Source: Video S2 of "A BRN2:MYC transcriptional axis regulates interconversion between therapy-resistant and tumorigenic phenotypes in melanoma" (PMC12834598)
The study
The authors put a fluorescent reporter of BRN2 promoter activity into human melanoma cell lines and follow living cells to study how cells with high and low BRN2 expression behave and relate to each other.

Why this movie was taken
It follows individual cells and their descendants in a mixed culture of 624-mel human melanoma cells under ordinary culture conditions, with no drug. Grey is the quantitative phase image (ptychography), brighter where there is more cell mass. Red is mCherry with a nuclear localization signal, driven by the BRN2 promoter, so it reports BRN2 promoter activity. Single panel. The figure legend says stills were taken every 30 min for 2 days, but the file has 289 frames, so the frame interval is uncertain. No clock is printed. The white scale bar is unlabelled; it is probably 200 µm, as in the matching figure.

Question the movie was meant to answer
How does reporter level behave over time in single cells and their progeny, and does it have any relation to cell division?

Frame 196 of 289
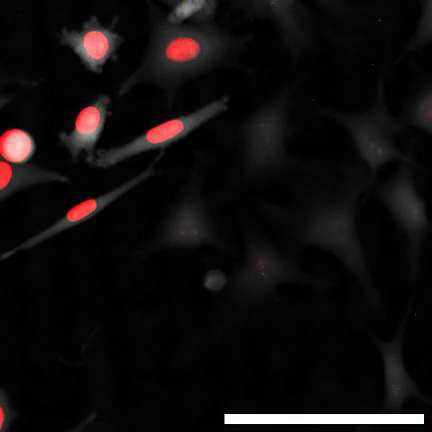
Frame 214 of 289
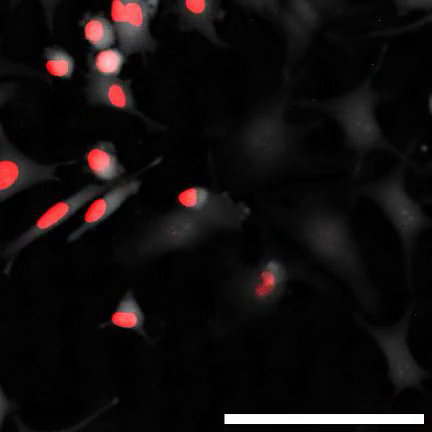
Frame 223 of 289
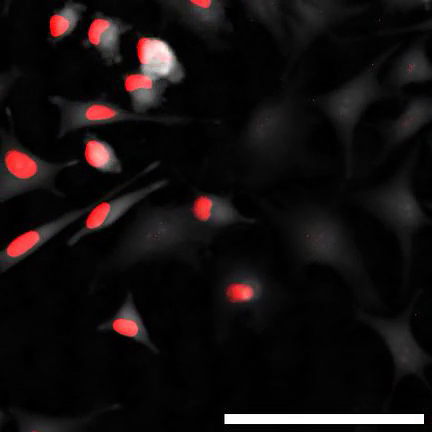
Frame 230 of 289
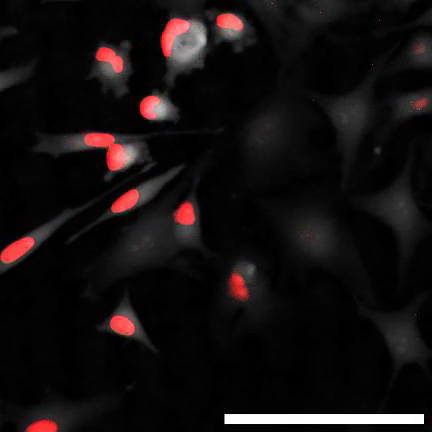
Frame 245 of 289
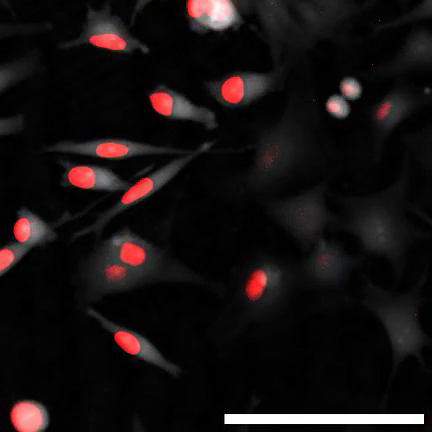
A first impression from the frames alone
Two low cells that stop dividing gain lasting BRN2 reporter without dividing. Seen: both cells come from the divisions near frames 83-88 and do not divide again for about 200 frames while they become very flat. The flat one shows nuclear specks from about 182, is bright from 207-214 and stays bright to 289. The other has a dim speckled nucleus at 245-256 and a distinct patchy one by 285-289. Spreading normally dims this reporter, so a rise in flat cells runs against the shape effect seen at mitosis. Inference: either the BRN2 promoter switches on in slow or arrested cells, or a weak promoter's stable mCherry builds up because division no longer dilutes it. Passive build-up should give a steady ramp that slows with time; a true switch should give a change in slope.

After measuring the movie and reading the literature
Dim melanoma cells brighten between divisions
Two of two flat, dim melanoma cells brighten over about 200 frames without dividing, as the paper itself marks, but the published curves that appear to follow one of them show its dividing sister starting to rise as well, so a special link to stopped division is not supported.

What cannot be tested comes first: no raw fluorescence, reporter half-life or cell-cycle marker is available, so neither arrest nor promoter activity is shown directly.

What is seen is simple. Two of two named cells, 3-2 and 2-1, go from dark to clearly red nuclei without rounding for division: no frame on either track from 100 on reaches the grey level of mitotic cells. The apparent timing misleads. The red display has a floor, so 2-1 looks empty long after the published curve matched to it has begun to rise. Shape matters too: red follows local grey level in 3-1, and 3-2's one-frame jump coincides with a round body landing on its nucleus, while no other nucleus listed jumps. 3-2 stays bright afterwards, so its gain is real though its step is not trustworthy.

A special link to stopped division is not supported. Fig 3C right matches lineage P2 by its division times, and both the undivided branch and the branch that later divides rise. In Video S1 one flat dim cell rises and then divides, while two flat undivided sisters show no gain over about 57 frames. Cell 2-1 is still gaining mass and has only just passed its mother's division mass, so it is late rather than demonstrably arrested.

The evidence is not one-sided. Both long-undivided cells end high, whereas both daughters of the dividing sister end low, which accumulation without division would also predict. Models with a change in production fit the published curves better than constant production, but the break moves between frames 107 and 152, the fits remain imperfect, and at the largest offset the per-mass advantage is small. I therefore favour a change in reporter output at about 70%, with passive build-up as the main rival for 2-1; for 3-2 the two cannot be separated.

None of the observation is new. The paper's Fig 3B recolours both cells from low to high, Fig 3C labels the matching branch 'Increase with mass', Fig 5J and S6 show gains and losses across 301 melanoma cells, and the text calls switching orthogonal to the cell cycle. Whether sisters share a delay before rising rests on one pair and stays a weak lead.

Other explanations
1. Passive build-up of stable mCherry at a constant rate, no dilution by division: about 15% as sole cause for 2-1; untested for 3-2. For: both undivided cells end high and 0 of 2 daughters of 2-2 do. Against: no-break models fit worse, and 2-2 rises before dividing. Division halves total and mass together, so it does not itself lower mCherry/mass.
2. Promoter switched on by arrest: about 10%. For: 2 of 2 long-undivided cells gain. Against: 2 of 2 dividing cells measured gain first; 2-1 keeps adding mass; 0 of 2 flat Video S1 sisters gained over about 57 frames, though that is shorter than 2-1 needed.
3. Display or shape effect alone: about 4% for the whole gain. It does account for much of the flicker in 3-1 and probably of the 206-207 step in 3-2. Against: 3-2 stays bright after the body leaves; 2-1's grey level is 34-36 throughout.
4. Uptake of red material by 3-2: about 1%. The body shows almost no red alone at 204-205, and specks precede contact.

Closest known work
Nearest, opened: PMC12834598 (the source). Same cells, same gain, same independence from the cell cycle. Left over: only the comparison of constant against changing production, by eye from its figure.
PMC7338542 (opened, abstract passage returned): induced BRN2 reduces proliferation; the causal direction is opposite and there is no lineage imaging in the passage.
PMC6433297 (opened at passages): slow-cycling p21-high human cells interconvert with faster ones; not about BRN2 in the passages read.
PMC9160289 and PMC10628298 (search abstracts only, not opened): KDM5B-high slow-cycling melanoma state; drug-free state switching in melanoma.

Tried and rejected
- Repeated frames: none.
- Frame-wide jump at 206-207: none in the other nuclei listed.
- Lamp drift: unlikely, since Fig 3C daughters stay flat while 2-1 rises; empty-background red excess did creep from 0.07 to 0.54 by frame 289, far too little to matter.
- Fitting movie pixels to production models: dropped because of clipping and near-saturation.
- My earlier statement of a sharp onset near frame 120 in both sisters: withdrawn after the fits.
- Possible third product of P3's mitosis, which appears to become the body landing on 3-2: DNA not imaged, not claimed.
- Whether 3-1 divides at 284-289: not resolvable, a bright cell overlies it; it is not counted on either side.

